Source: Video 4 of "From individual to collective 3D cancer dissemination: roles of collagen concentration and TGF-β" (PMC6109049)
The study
The authors embed H1299 cells (a metastatic human non-small cell lung cancer line) in 3D collagen I gels inside microfluidic devices, vary the collagen concentration and TGF-β, and measure how single cells and multicellular clusters grow and move.

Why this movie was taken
It is part of the comparison of two cluster classes, defined by eccentricity: spheroids (below 0.8) and strands (above 0.8). This one is cited for spheroids. From the text, the gel is 4 mg/mL collagen treated with TGF-β (10 ng/ml) for 7 days before filming; the frames carry no label to confirm this. Transmitted-light time-lapse (bright-field in the text, phase-contrast in the methods), greyscale, single panel, no fluorescent marker. Clusters were followed for 24 h; the methods give 20 min between images for single-cell tracking, and 73 frames at that interval would span 24 h. No clock or scale bar is printed.

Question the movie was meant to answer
Over about a day, does a spheroid-type cluster change its shape, its outline or its position in the gel, and if so, how?

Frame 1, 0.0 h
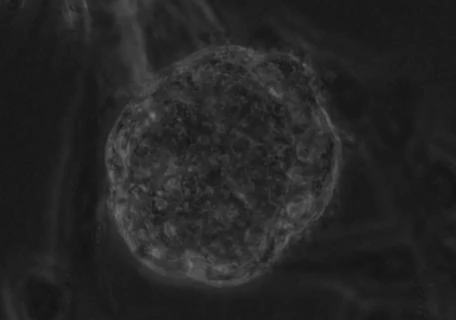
H1299 lung cancer cells have built a compact, nearly round multicellular cluster in a collagen I gel, probably by repeated division of one or a few founder cells over the preceding week. Such a cluster holds its shape through a balance: cell-cell adhesion and contractile actomyosin, especially at the surface, pull it round, proliferation pushes it outward, and the collagen mesh both resists expansion and gives integrins something to grip. To leave, cells must squeeze through pores or cut fibres with matrix metalloproteinases. TGF-β is known to promote mesenchymal behaviour, contractility and protease expression, so the film asks whether a cluster conditioned with it stays put, rotates, grows or invades.

At the start the cluster is cohesive and close to isotropic, which fits the spheroid class. Cells at the periphery lie flattened along the gel boundary, forming a thin, almost continuous rim, while the interior is so densely packed that individual cells are hard to separate. A shallow notch sets off a bulge on one flank, perhaps a locally growing group or a second cluster that has merged. No clear invading protrusion breaks the rim. Blurred elongated structures outside, one meeting the cluster's edge, are probably out-of-focus cells or strands; whether any is attached cannot be judged from one frame.

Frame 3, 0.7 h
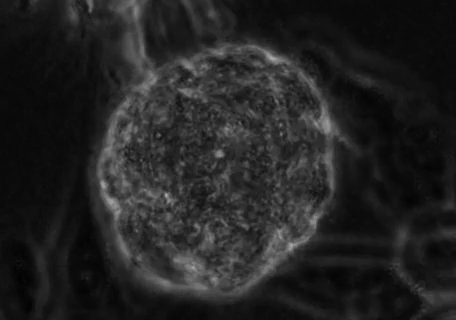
The cluster is active inside a nearly constant envelope: over 40 minutes its fine interior texture changes while the whole stays round and cohesive. The change is too quick for division or growth, so cells are probably sliding past one another, although light crossing many overlapping layers could turn small movements into a large change of texture. The cluster is not turning as a body: a compact bright spot near its centre stays in the same place from 0.3 to 0.7 h, and the rim pattern does not shift around the edge. The jump in contrast after the first frame is optical, so part of the new texture may be too.

The surface remodels as well. The notch beside the original bulge becomes shallower, while a new shallow indentation appears on the opposite flank by 0.7 h, as expected if peripheral cells locally contract and push. No cell breaks through the rim. The outline looks slightly larger from 0.3 h, but its rim is also softer, so this is more likely focus than swelling.

The elongated neighbour now appears to meet the rim more clearly, and thin parallel processes run between another flank and a neighbouring structure. Probably these are cell extensions or tensed collagen, revealed by better contrast rather than newly made.

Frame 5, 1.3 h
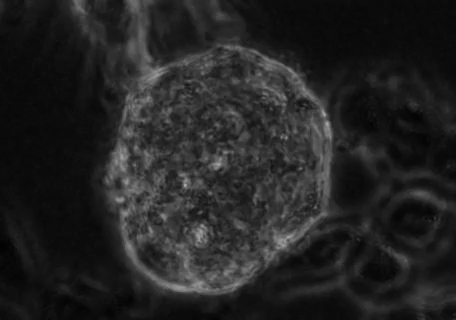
The cluster keeps reshaping its surface without spreading. At 1.0 h a sharp cleft sets off the lower lobe, where neighbouring groups of peripheral cells probably pull or push against each other, but by 1.3 h it has largely smoothed out, so the lobe is not separating. Beside it the once-crisp rim has become ragged and granular, perhaps from blebbing or short protrusions, though no cell leaves. The opposite flank has drawn into straighter facets lined by elongated cells, consistent with cortical tension. The cluster looks slightly narrower than at 0.7 h, but its projected area has only returned to the starting value as the rim came into sharper focus, so this is no clear contraction, and there is no sign of growth.

A bright, granular patch inside holds its place from 1.0 to 1.3 h while the texture around it changes. That favours local rearrangement over whole-cluster rotation.

The neighbouring structures reshape quickly: a branched process reaching the rim at 1.0 h draws back and gives way to rounded, looped outlines. The earlier parallel processes were therefore more likely extensions of motile cells than collagen.

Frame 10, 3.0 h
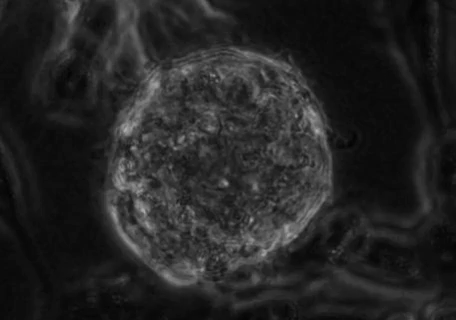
The cluster rounds up over this interval: the bulging lower lobe draws in slightly and the straight facets relax into a more even curve, while width hardly changes. Peripheral cells appear as thin, closely spaced layers following the boundary, probably flattened by circumferential actomyosin tension that pulls the cohesive mass toward a sphere. The ragged flank smooths by 2.3 h, then a small notch opens just below it by 2.7 h, so the earlier raggedness was transient surface activity, not the start of invasion.

Inside, the granular patch stays near its place until 2.0 h, then is no longer distinct at 2.3 h. A compact bright body, possibly a rounded or dying cell, stays near the centre from 2.3 to 3.0 h. Both argue against fast rotation in the image plane and for local cell shuffling.

Outside, looped neighbours give way to long processes beneath the cluster. The lower rim becomes less distinct near them by 3.0 h, but no cell visibly exits.

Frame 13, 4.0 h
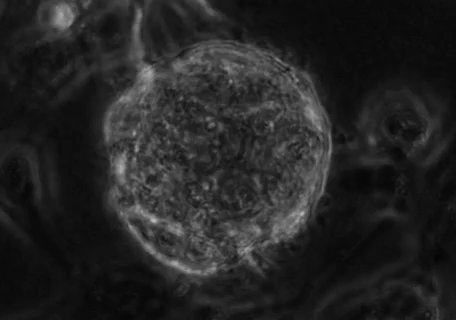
The cluster stays cohesive while its surface remodels locally. On the flank above the old notch, a smooth, rounded bulge appears at 3.7 h and broadens by 4.0 h; probably a few peripheral cells are being pushed out where cortical tension is weaker, while the lower lobe draws in further. By 4.0 h a brighter internal boundary sets a crescent of cells in this lobe apart from the interior. Fine spikes extend outward from the lower rim from 3.3 h and are sharpest at 4.0 h, possibly protrusions gripping collagen, but no cell body follows them.

Two compact bright bodies near the centre barely move from 3.7 to 4.0 h, again arguing against fast in-plane rotation.

At the upper shoulder, a straight process persists from 3.3 h and meets a brightened patch of rim, suggesting contact, perhaps under tension. An out-of-focus neighbour appears to migrate past the opposite flank without joining, if it is one cell. Individual cells thus seem far more mobile than the cluster.

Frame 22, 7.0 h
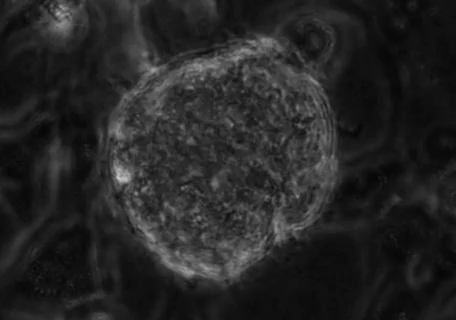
The cluster turns from rounded to more angular over these three hours, yet stays cohesive and hardly grows. The upper-flank bulge and the crescent's internal boundary are gone by 4.7–5.3 h, so that lobe was reabsorbed, not shed. At 6.0 h a smaller lobe swells at the lower pole, then merges into a broad corner by 6.7 h. By 7.0 h a sharp cleft cuts into the lower flank on the opposite side. Peripheral groups are probably contracting and yielding in turn, with cell-cell adhesion holding them together.

A rounded neighbour travels around the far flank and reaches the upper rim by 6.7–7.0 h, where the cluster's outline has sharpened into a corner. It may be pulling on the rim or joining, but it could also lie at another depth. Another neighbour sends a process up to the lower rim around 5.3 h, with no visible exchange of cells. The shoulder process persists but looks fainter, while the rim beside it has flattened. No cell visibly leaves.

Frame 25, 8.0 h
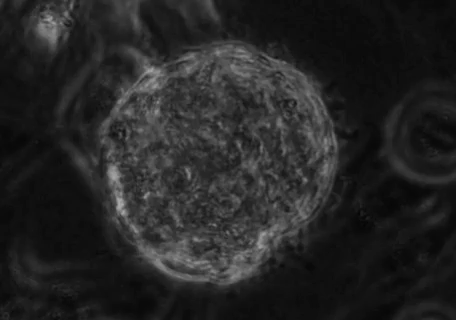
The cluster rounds up again over this hour, from angular toward nearly circular. It gets slightly wider as its height shrinks a little, which suggests reshaping rather than growth. The cleft in the lower flank fills gradually to a shallow dent by 8.0 h, so that lobe did not bud off. By then peripheral cells lie in continuous curved layers across the top, as expected if cohesion and circumferential contractility even out the surface.

The rounded neighbour is already gone from the upper rim by 7.3 h, while the corner there persists before softening. The neighbour was therefore probably not holding that corner by pulling, though its fate is unclear. At the shoulder, a small gap within the rim at 7.3 h and a notch at 7.7 h close by 8.0 h, probably as surface cells slide.

A dark granular body seems to drift along the upper flank, but a bright rim patch opposite mainly elongates in place, favouring local flow over whole-cluster rotation. Short spikes fringe the old cleft, but no cell visibly leaves.

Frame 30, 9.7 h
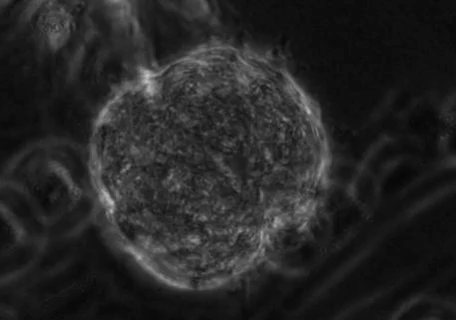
The cluster goes from nearly round to lobed over these 100 minutes, while remaining cohesive and close to the same size. The cleft in the lower flank reopens where it had filled by 8.0 h: granular material gathers there by 8.7 h, then it cuts sharply inward by 9.3 h, leaving a ragged lobe beside it at 9.7 h. Its return suggests a persistent weak seam between cell groups, so the earlier filling was only temporary. A looped neighbour comes close to this lobe, where the rim is hard to trace, so contact or exchange cannot be excluded.

At the upper shoulder, the straight process sharpens from 8.7 h and meets a rim that dents into a bright-tipped notch by 9.7 h. A pull alone should draw the rim outward, so perhaps this spot is anchored or contracting while cells bulge on both sides; the cap beside it has swollen since 8.3 h.

Another rounded neighbour appears against the far flank at 9.0 h without deforming it much. No cell clearly leaves.

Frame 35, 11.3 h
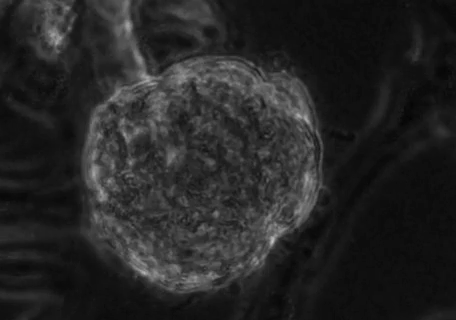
The cluster reshapes its surface lobes around lasting landmarks while remaining cohesive and close to its earlier size. The lower cleft is still deep at 10.0 h and eases only gradually until about 11.0 h, as its ragged neighbouring lobe gains a smooth, layered rim by 11.3 h. The flank stays dented there throughout, supporting a lasting seam between cell groups whose depth varies with local tension. Across the upper flank, a new notch separates the cap from a rounded shoulder from 10.7 h, so another peripheral group is probably bulging.

At the opposite shoulder, the bright inward tip flattens into stacked peripheral layers by 11.0 h. The outside process still meets this spot, more sharply by 11.3 h, suggesting lasting contact, though not proving a pull. Beneath it, a bright internal streak at 10.3 h is followed by rounded compartments with bright borders from 10.7 h, which deform by 11.3 h without moving around the cluster; these are probably cells or small groups rearranging in place.

Looped neighbours on both sides disappear from view, but no cell visibly leaves the cluster.

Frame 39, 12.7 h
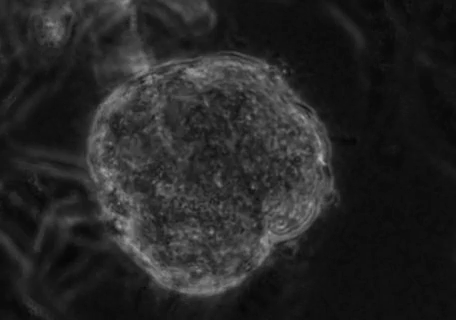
The cluster moves its bulging from one flank to another while staying cohesive. The rounded group on the upper flank is still distinct at 11.7 h, shrinks by 12.0 h and has blended into a continuous layered edge by 12.7 h, so it was reabsorbed. Meanwhile the lower seam, never fully closed, deepens into a sharp cleft, and the lobe beside it fills with curved, nested layers, probably peripheral cells wrapping around a group under tension. The same seam reopening again supports a lasting boundary of weaker adhesion.

On the opposite flank, a dark granular patch at the rim at 12.0 h is followed by a small indentation at 12.3 h, which becomes a shallow, ragged edge. Parallel processes from outside end near this flank and a branched network gathers below it; contact is possible, but no cell visibly joins or leaves.

The shoulder process thins and blurs by 12.7 h, yet the rim there only becomes smoother, weakening the idea that its pull shapes the cluster. Overall size barely changes.

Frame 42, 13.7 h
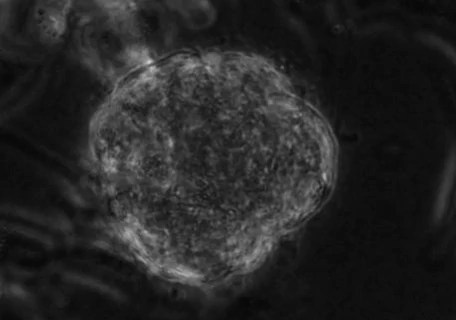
The cluster gathers its separate bulges into one broad lobe while staying cohesive. A notch forms on the upper flank at 13.0 h and persists, while the lower cleft opens into a wide, shallow concavity by 13.3 h and the nested layers beside it blend into a continuous rim. Between these two indentations, a large group of cells now bulges outward as a unit, probably pushed by neighbouring contraction. The lower pole draws in slightly as the width increases a little, suggesting redistribution rather than growth.

Along the opposite lower flank, peripheral cells form brighter, elongated layers by 13.7 h, consistent with flattening under tension. A bright arc inside stays nearly fixed from 13.0 to 13.7 h, again arguing against in-plane rotation.

The shoulder process returns, thick and sharp at 13.3 h, then blurs by 13.7 h, so its earlier fading probably reflected movement through focus rather than loss of contact. The rim there is not drawn outward. The branched neighbours touching the far flank at 13.0 h have dispersed by 13.7 h, with no cell visibly leaving the cluster.

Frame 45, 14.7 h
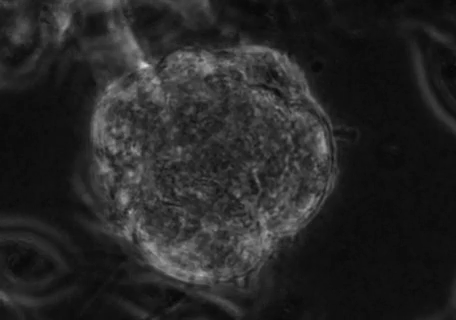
The cluster again splits its surface into lobes while remaining cohesive and close to the same size. The lower seam sharpens into a cleft at 14.0 h, softens by 14.3 h and is still indented at 14.7 h, while the lower pole rounds up beneath layered peripheral cells. The upper-flank notch smooths by 14.0 h, but a dark groove then opens just inside this region and persists, partly outlining a cap of cells; probably this group is shearing against its neighbours.

The shoulder process sharpens from 14.0 h and meets a bright spot at the rim, which is dented there by 14.7 h as the adjacent cap swells. This repeats the pattern at 9.7 h and supports a lasting contact or anchor around which cells bulge, rather than a dominant outward pull.

The far flank becomes ragged at 14.3 h, then largely smooths. The internal arc holds its place until 14.3 h before losing definition, again favouring local shuffling. Short spikes fringe the lower pole, and looped neighbours reshape nearby, but no cell visibly leaves.

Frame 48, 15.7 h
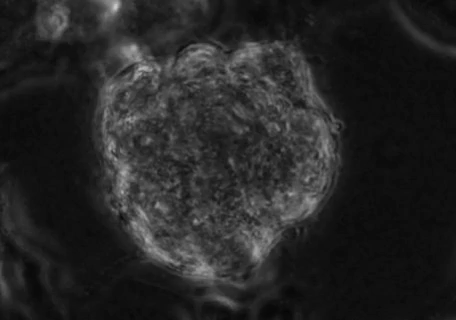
The cluster breaks its upper surface into separate lobes while staying cohesive and close to the same size. The cap bulges into a smooth dome at 15.0 h, flattens at 15.3 h, then rounds up between two notches by 15.7 h, with a layered lobe on the shoulder and an angular corner on its other side. Small groups of surface cells are probably contracting or bulging semi-independently. The groove inside the corner is gone by 15.0 h, so that shear boundary was short-lived.

The shoulder process shortens and blurs, leaving a rounded bright body beside the rim by 15.7 h. It may have retracted or left focus, but the dent beside it persists, so a visible pull is not needed to maintain it.

On the flank opposite the shoulder, the small dark rod touching the rim at 14.7 h is probably not a failed protrusion: a dark body has lain in the gel at about this spot since a neighbour's process withdrew in the second hour, usually with a gap between it and the cluster. It vanishes by 15.0 h, and a separate bleb-like knob stands on the rim a little higher up from 15.3 h; whether they are related is unclear. The lower seam deepens again beside a tapered pole, while the ragged flank across from it becomes lined by elongated, probably flattened cells. No cell visibly leaves.

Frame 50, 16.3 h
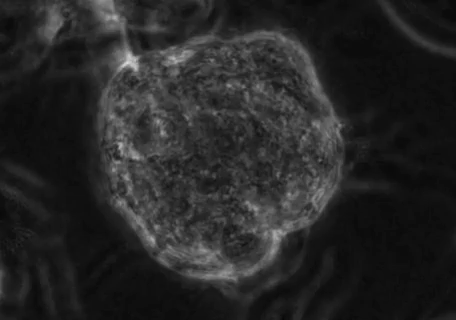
The cluster evens out its upper surface within 20 minutes, showing that the separate lobes there were short-lived. By 16.0 h the dome and both notches have merged into one continuous, layered edge. Surface cells probably slid and flattened together under shared tension; such speed argues against growth. The angular corner beside them persists, and its slightly greater bulge at 16.3 h cannot be separated from a focus shift that softens the whole rim in that frame.

The lower pole broadens at 16.0 h, so bulging now favours that side. At 16.3 h it also shows a rounded, dark compartment enclosed by a bright rim. This could be a cell or small group bounded by stretched peripheral cells, but it may simply have been revealed at the new focal level. The persistent seam still notches the surface beside it.

The shoulder process reappears, taut and sharp, ending in a bright wedge at the rim, so its earlier shortening was more likely focus than lasting retraction. The old dent has nearly filled, so contact does not require one. The knob on the opposite flank is less distinct at 16.3 h as faint processes appear outside; no cell visibly leaves.

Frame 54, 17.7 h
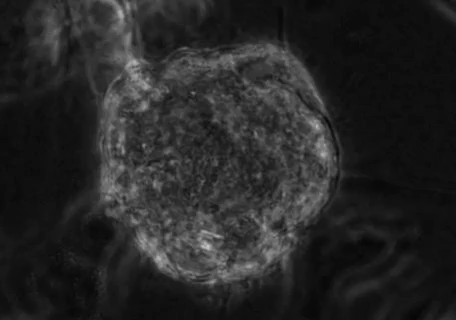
The cluster rounds up somewhat over these 80 minutes as its lower pole draws in, staying cohesive with no lasting change in size. The bordered compartment at the lower pole is no longer seen once focus recovers at 16.7 h, when the pole tapers to a ragged tip; a dark granular patch remains there later while the tip blunts. The seam beside it loses its sharp notch by 17.7 h, probably as peripheral cells slide across it, but the flank stays flattened there, so the boundary has not vanished.

At the shoulder, the bright wedge extends inward as a streak at 16.7–17.0 h, and the rim beside it dents again, still indented at 17.3 h. Cells there may be aligning with a contact that both holds and indents the surface. Along the upper flank beyond the corner, a dark curved line from 17.3 h marks off an outer cap of cells and is continuous by 17.7 h. It is perhaps a boundary between surface cells and the interior, sharpened as the rim returns to focus.

The cluster looks largest at 17.0 h, when the rim softens and a lens-shaped neighbour comes into view for that frame only; both fit a brief focus shift. No cell visibly leaves.

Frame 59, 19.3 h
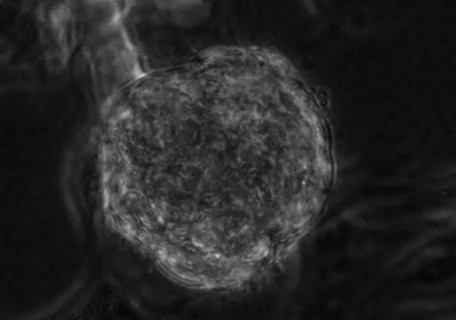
The cluster keeps redistributing its surface cells, with little overall growth. At the upper shoulder, the dent fills and the inward bright streak disappears by 19.0 h, leaving a smooth rim met by a sharp, bright-tipped process. Cells aligned behind this contact have probably slid or flattened beneath it, although focus may sharpen the change. The contact therefore outlasts both dent and streak, and the rim is still not drawn outward.

On the upper flank, the dark line inside the rim persists to 18.7 h, then fades as the corner rounds off, probably because surface layers slid across that boundary. A small granular knob appears outside this flank at 19.0 h and remains at 19.3 h; it could be a bleb, debris or a short protrusion.

The lower seam, which has dented the outline almost throughout, fills nearly flush with the surface by 19.3 h, marked only by a small dark notch. On the lower flank across from it, the ragged surface gains flattened layers, but from 18.7 h a step sets off the layered lower lobe. Constriction has thus shifted from one side of the lower pole to the other. A rounded body at the rim near the seam at 18.0 h is gone by 18.3 h, its fate unclear. Long processes nearby sharpen, then fade, but no cell clearly leaves.

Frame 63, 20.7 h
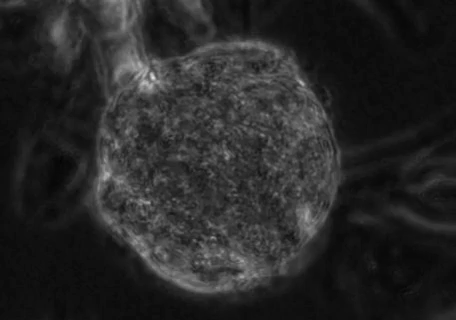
The cluster keeps its cohesion while its surface cells reorganise around the shoulder contact. A bright granular patch appears just inside the rim there at 19.7 h and stays through 20.7 h. The rim over it flattens at 20.0–20.3 h, then dents by 20.7 h as fine bright streaks converge on the contact and the neighbouring cap bulges. This further cycle of filling and denting supports a lasting anchor; cells there may be contracting or aligning toward it, although a rounded body seen outside from 20.3 h could instead be pressing on the rim.

The lower seam stays nearly flush and shows an almost smooth edge by 20.7 h, apart from a dim band lying along the outside of that flank from 20.3 h. Bright patches on both lower flanks keep roughly their positions from 20.0 h, arguing against rotation. The small knob outside the upper flank becomes a ring, then fades without advancing, favouring a bleb or debris over invasion.

The cluster looks about a seventh larger in area at 20.7 h, but the change comes in a single frame in which the rim also loses its crisp dark edge, so focus is a far likelier cause than spreading or swelling. Processes approach the flank above the seam, but no cell visibly leaves.

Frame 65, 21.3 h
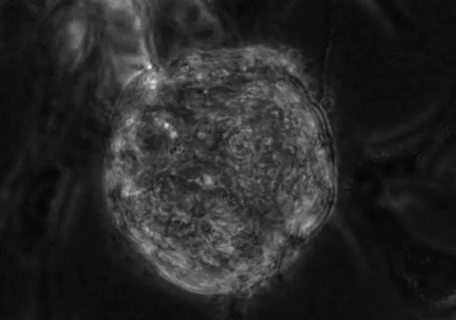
The cluster returns to the size it had at 20.0–20.3 h, so the widening at 20.7 h was a focus effect, and nothing here shows the whole mass contracting. The surface does change locally: the flank below the shoulder moves inward, and the cap flattens into a broad plateau of stacked layers, probably peripheral cells sliding and flattening. The dark line just inside the upper flank is visible again by 21.0 h; since it was there before the blurred frame, it is no new boundary.

The shoulder contact stays bright and indented while this happens, again behaving like an anchor. On the lower flank a dark notch opens beneath the bright patch by 21.0 h and persists. It lies where the recurrent lower seam has been, so that boundary has reopened after being nearly flush, again suggesting weaker cohesion there. Inside, a dark rounded compartment bordered by bright bodies emerges on the shoulder side by 21.3 h, possibly rearranging or dying cells, and a compact bright body appears near the centre.

The small ring outside the upper flank is visible again, with a thin line leading away from it, so my bleb-or-debris reading is less secure: it could be a slender protrusion or a fibre. No cell body visibly leaves.

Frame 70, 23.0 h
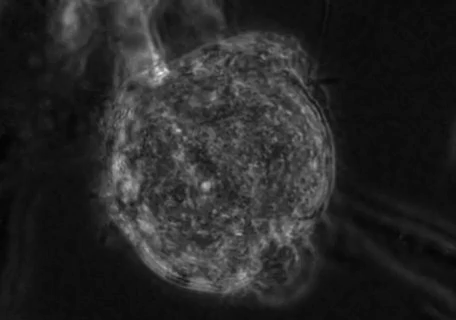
The cluster pushes out its most distinct lobe so far, yet remains one cohesive body. The reopened notch of the lower seam fills by 22.0 h. From 22.3 h a rounded swelling emerges at this site and grows quickly to 23.0 h, with a thin smooth rim around dark, looped contents and a brighter granular boundary separating it from the main mass. Perhaps pressure within the cluster forces a cell group, or a large bleb, through a weakly held part of the surface. A neighbour moving in against the cluster, or out-of-focus material coming into focus, could also contribute. That the swelling appears where the outline had been dented for most of the day favours a local weak point, and the blunt front looks more like bulging than invasion by a leading cell.

The top also swells outward by 23.0 h, next to a notch on the upper flank, while the shoulder contact stays bright and in place. The compact bright body near the centre has barely shifted since 21.3 h, again arguing against in-plane rotation. Long processes sharpen beside the flank just above the new lobe, one having met the rim there since 21.3 h, but no cell visibly detaches.

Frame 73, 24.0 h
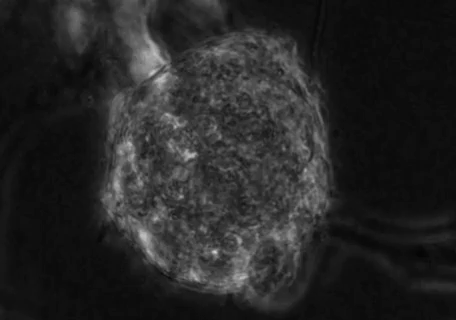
The cluster ends the film still cohesive, and may be beginning to wrap its new lobe rather than releasing it. The lobe's dark contents gather into a rounded, bright-bordered compartment by 23.7 h. By 24.0 h this is narrower and bounded by layers continuous with the adjoining flank, while a faint outer rim remains. Surface cells are probably sliding over it, though an overlapping neighbour is still possible.

Fine dark spikes project from the upper and opposite lower flanks, then fade by 24.0 h with no cell body following, as expected of probing protrusions, unless they left focus. The shoulder rim flattens into a straight facet against a broadened neighbour, so pressing or adhesion there is as plausible as a taut anchor. The compact central body is no longer distinct by 23.7 h. The granular patch on the shoulder side, visible on and off since 21.3 h, remains and seems to lie slightly deeper, probably through local rearrangement.

Over the day, the cluster stays in place with little net growth. Its surface lobes vary in depth from frame to frame, but the main dents keep roughly the same places for many hours, so the cluster reshapes without turning. No cell visibly escapes.

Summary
H1299 cells form a cohesive cluster that behaves like a slowly deforming tissue. Cell-cell adhesion and probably cortical actomyosin tension hold it together, while collagen surrounds it. Over 24 h its surface varies between rounder (8.0 h, 13.3 h) and more angular or lobed (7.0 h, 15.7 h). Lobes and notches change depth within 20–40 min, too fast for growth, suggesting local yielding and sliding of surface cells; flattened peripheral layers repeatedly smooth over notches. Beneath this flicker the pattern is stable: the lower seam dents the outline at nearly the same place from 0 h until about 18 h, and the shoulder dent recurs at its contact site. The cluster does not rotate measurably in the plane: the rim pattern shifts by no more than about 2° between frames and dents stay put for 12 h, while fine interior texture largely changes every 20 min. Bright internal patches can hold position for one to several hours. From 22.3 h a lobe swells at the seam, and by 24.0 h it is a bordered compartment partly enclosed by layers. Neighbouring cells move and reshape much faster than the cluster. No cell visibly escapes.

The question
The spheroid stays in place and compact while its outline changes continually in detail. Its centre wanders by less than a tenth of its diameter, farthest around 11.3 h, and returns almost to its start; a dark body in the gel beside it moves much less between 2 and 13.7 h, so part of the excursion is real. No directed migration is evident. Projected area stays within about a tenth of its usual value, with a small dip near 4.7 h; brief enlargements at 9.7, 14.0, 16.3, 17.0 and 20.7 h coincide with rim defocus. The long dimension ends about a tenth greater if the late lobe is included. Eccentricity stays at or below about 0.55 (axis ratio at least 0.84), well under 0.8, so it remains a spheroid. The movie answers the question clearly for this cluster's shape and position, but only partly for growth, because depth is unseen. One cluster cannot establish class behaviour, collagen or TGF-β effects, or mechanism.

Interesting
The lower seam never fully disappears until about 18.7–20 h, sharpens repeatedly (7.0, 9.7, 12.7 and 15.7 h), reopens at 21.0 h, and is where the final lobe emerges. It could mark a weak-adhesion boundary, perhaps between merged or clonal groups. Persistence: fairly sure; cause: unsure. H1299 cells have been reported to carry membrane E-cadherin with low p120-catenin (PMC3913724), so multicolour founder cells with cadherin, p120-catenin and collagen imaging would test it.

An elongated structure meets the shoulder rim at 0 h and again at 24.0 h, while the rim there dents, fills and flattens. It might be an anchor, a cell contact or a pressing neighbour. Recurrent apparent contact: moderately sure; force transmission: unsure. Confocal imaging, laser cutting and matrix-displacement mapping would distinguish these.

The late lobe could be a cell group extruded by pressure, a bleb, a fluid-filled space or an overlapping neighbour. Swelling: fairly sure; identity: unsure. Nuclear and membrane labels in 3D would identify it; myosin or ROCK inhibition would test contraction, and longer filming would show whether it is reabsorbed or seeds invasion.

